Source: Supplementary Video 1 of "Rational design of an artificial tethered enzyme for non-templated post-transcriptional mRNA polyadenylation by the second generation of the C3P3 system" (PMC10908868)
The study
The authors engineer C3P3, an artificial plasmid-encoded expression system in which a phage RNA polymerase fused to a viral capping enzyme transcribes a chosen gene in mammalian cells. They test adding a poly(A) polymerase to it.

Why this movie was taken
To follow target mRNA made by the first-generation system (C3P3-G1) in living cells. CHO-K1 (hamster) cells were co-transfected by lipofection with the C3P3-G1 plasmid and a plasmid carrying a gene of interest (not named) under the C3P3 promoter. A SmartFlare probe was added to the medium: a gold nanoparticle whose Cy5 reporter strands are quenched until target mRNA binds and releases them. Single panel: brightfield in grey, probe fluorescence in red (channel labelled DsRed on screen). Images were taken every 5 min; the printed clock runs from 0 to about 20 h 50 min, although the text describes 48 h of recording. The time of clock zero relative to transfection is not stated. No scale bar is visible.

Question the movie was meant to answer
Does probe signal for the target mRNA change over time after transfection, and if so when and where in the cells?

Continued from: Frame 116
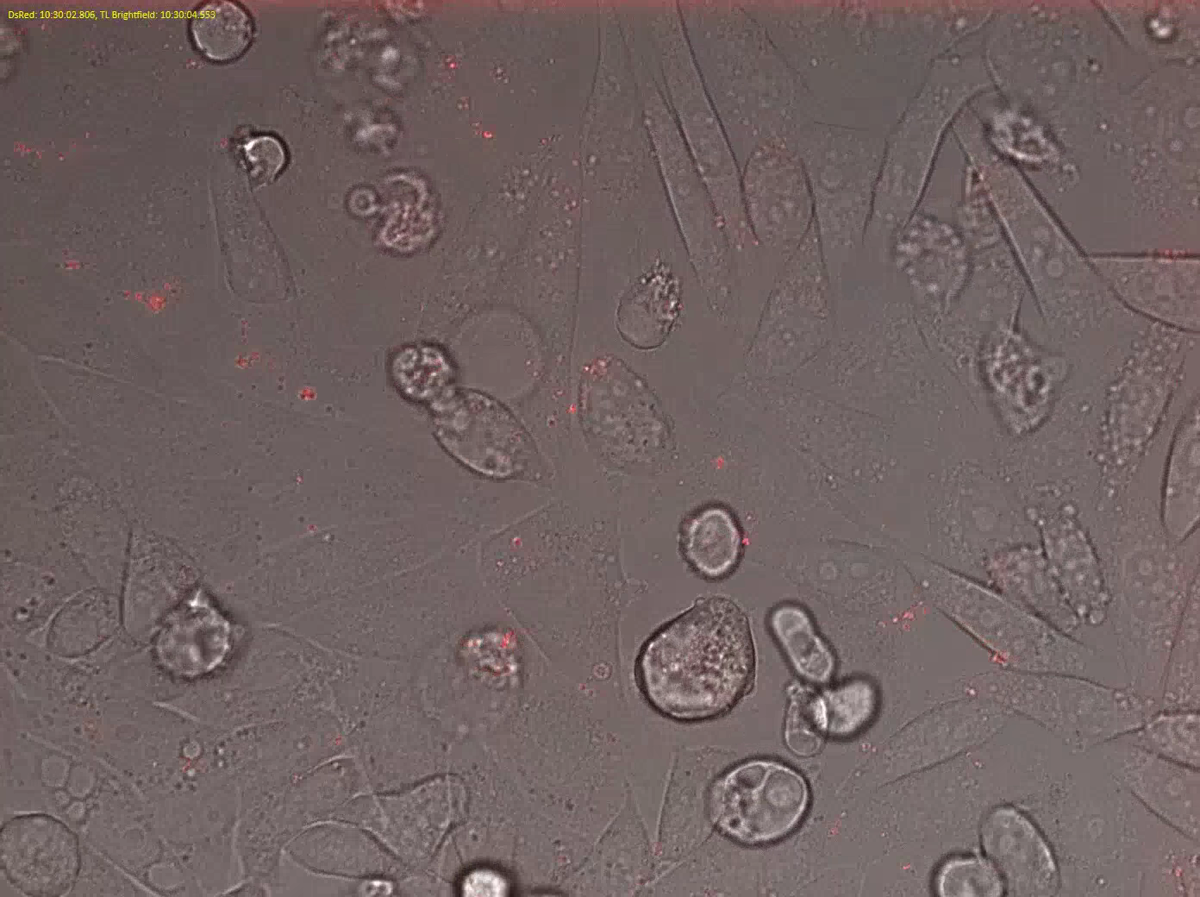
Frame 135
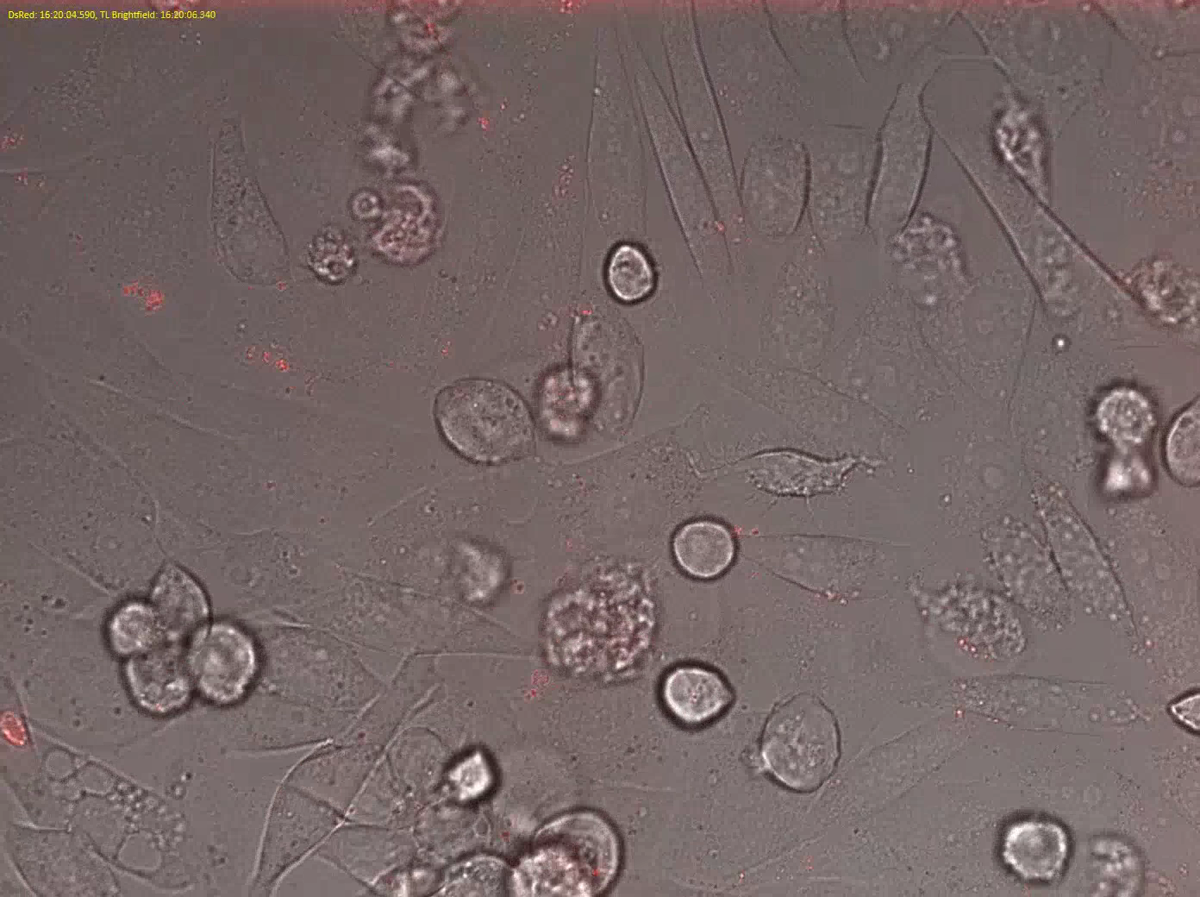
Probe signal now follows dead cells and debris more closely than any likely build-up of target mRNA. The large granular round body, the remains of the multinucleate giant, keeps a sharp edge until about 36 h, then by 36 h 20 breaks down into a lumpy mass, probably as its membrane fails. Its signal, low since it shrank, recovers only to about half the living peak by 40 h 20. At the right edge, a spread cell whose margin already carried puncta retracts around 37 h and becomes a labelled granular mass by about 38 h 10. Leaky corpses could let probe in or bind it nonspecifically, while released nucleases or autofluorescence could add signal.

The lobes of the vacuolated cell gather again into one vacuolated cell by 36 to 37 h, so failed cytokinesis now fits better than apoptosis. Few vacuoles remain in it by 40 h 20. Its vacuolated partner contracts around 37 h 50 beside a granular cap and ends as a small, highly refractile sphere, more like decline than recovery.

At the left, four rounded cells cluster by about 37 h and stay round, so division cannot be told from stress. They and most spread cells remain largely dark. A bright body enters at the left edge by about 39 h 40; it resembles the cluster that left there earlier, so it is probably the same aggregate.

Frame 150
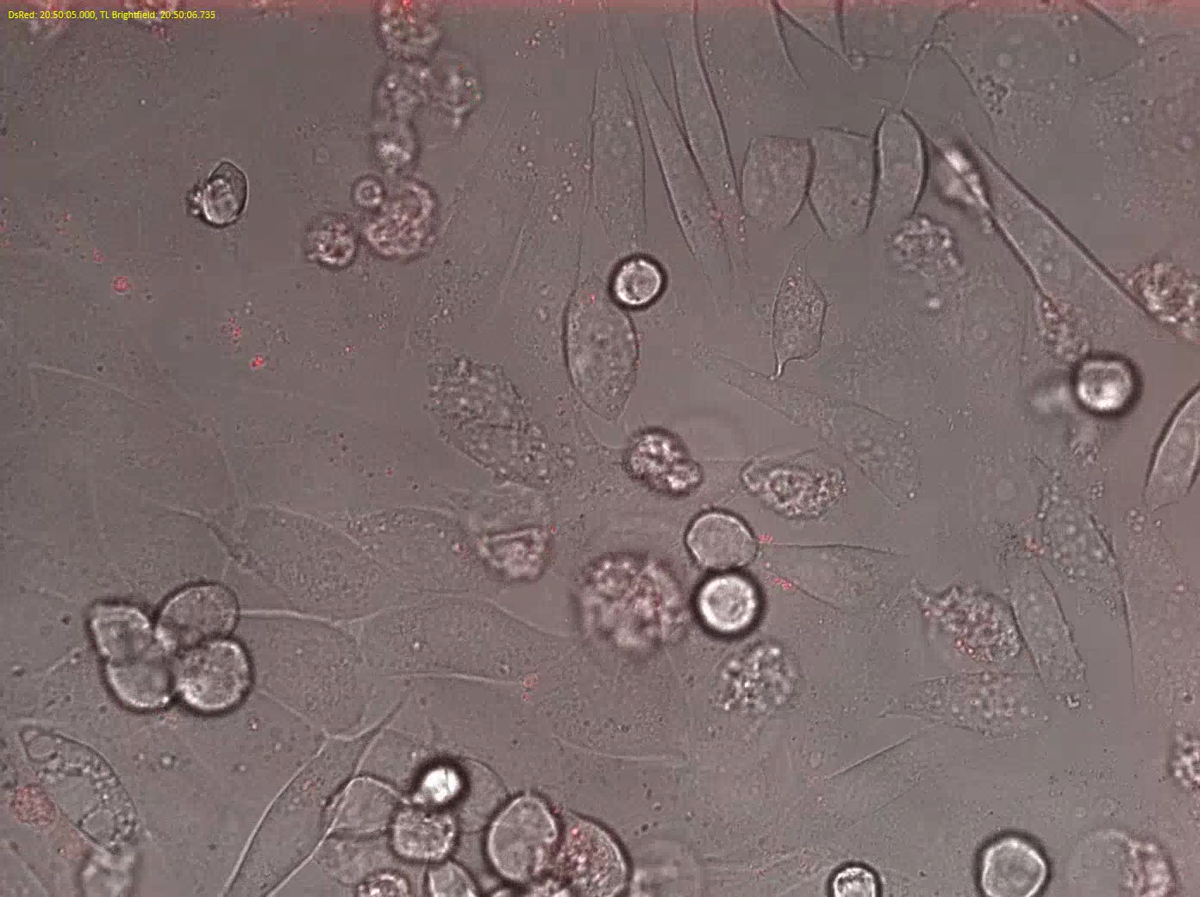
By the end of the movie, at about 44 h 50, probe signal marks dying cells, aggregates and debris better than any sustained rise in target mRNA. A spindle cell near the centre contracts and blebs around 41 h 50 and is a granular mass inside a pale ghost by about 42 h 20; it was dark before and gains only trace signal. The formerly vacuolated cell crumples from about 42 h and bursts at 44 h 10 into a pale ghost with a granular mass, still dark, so losing its vacuoles was not recovery and a fresh corpse need not be labelled at once. Its partner stays a small refractile sphere. A labelled corpse drifts off an oval cell and leaves it dark, so that signal was not the living cell's.

At the left edge, a spread cell ends with a granular, weakly labelled mass within its outline. The bright aggregate beside it dims and spreads from 43 h 30, so probe released from or bound to debris could explain this as well as mRNA.

Division continues without signal: a cell rounds by 41 h 30, is a pair by 42 h 20, then flattens. The left cluster stays round, more likely arrest or stress than mitosis.

C3P3-G1 may still work below detection; without controls, this field cannot tell scarce mRNA from poor probe delivery.

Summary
C3P3-G1 needs several steps to work: host cells express the phage polymerase-capping enzyme fusion, which transcribes the target gene, and the SmartFlare probe must enter and meet that mRNA before Cy5 is unquenched. Over about 44 h 50 (the printed clock passes midnight), most CHO-K1 cells divide, spread or die with little target signal, while a few gain haze for hours and then lose it. Cells stay essentially dark through 6 h while many divide. From about 6 h 40 to 12 h, a few gain puncta and haze. An upper-left spindle cell brightens from about 12 h 20 to 19 h, rounds, and collapses by 23 h 10. A round cell brightens from 17 h 50 to about 25 h, then fades before it dies at 31 h 30. A multinucleate giant gains haze roughly fivefold between 23 h 10 and 27 h 40, then shrinks after 31 h 50. Puncta are most widespread near 29 h, later sparser. From about 35 h, signal mainly marks corpses, aggregates and debris, while most spread cells stay dark and some still divide.

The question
The movie answers partly. Probe signal does change: it is near background to 6 h, appears in a minority of cells from about 7 h, and peaks in different cells between about 13 h and 28 h. It lies as puncta, probably endosomal or surface-bound, with diffuse cytoplasmic haze in a few cells. None of the clearly rising cells followed here keeps its rise to the end; late signal lies largely in granular dead cells and aggregates. Whether the signal reports target mRNA is not answered. Aggregation, nuclease release and autofluorescence remain possible, and no untransfected or scrambled-probe control is shown. In another study, SmartFlare fluorescence followed probe uptake rather than transcript level (PMC5600982).

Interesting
1. Haze is lost in two ways. The spindle cell loses it abruptly between 22 h 50 and 23 h 10, as it collapses; the round cell loses nearly all by 30 h 40, before it becomes a ghost at 31 h 30. Rupture could release soluble strands in the first, while strand breakdown, efflux or bleaching could act in the second. I am fairly sure of the order, not the cause. A viability dye, scrambled and uptake-control probes would test it.

2. The multinucleate giant shows the longest late rise in a living cell. It had several nuclei by about 7 h and was not seen to round before then, so its origin probably precedes the movie. More plasmid, more probe uptake or extra thickness could contribute, though its footprint shrinks too little for thickness alone. A nuclear marker, a volume dye and target mRNA FISH would separate these.

3. Two cells near the giant become heavily vacuolated by 23 h 10. One rounds, splits into lobes by 33 h 40 and regathers by 36 to 37 h, as in failed cytokinesis; it loses its vacuoles but bursts at 44 h 10. The other contracts to a refractile sphere. This could be endosomal swelling from lipofection stress that ends in death. I am only moderately sure that every lobe was followed. Fluid-phase dextran, a lysosome marker and mock-lipofected controls, with cell tracking, would test it.

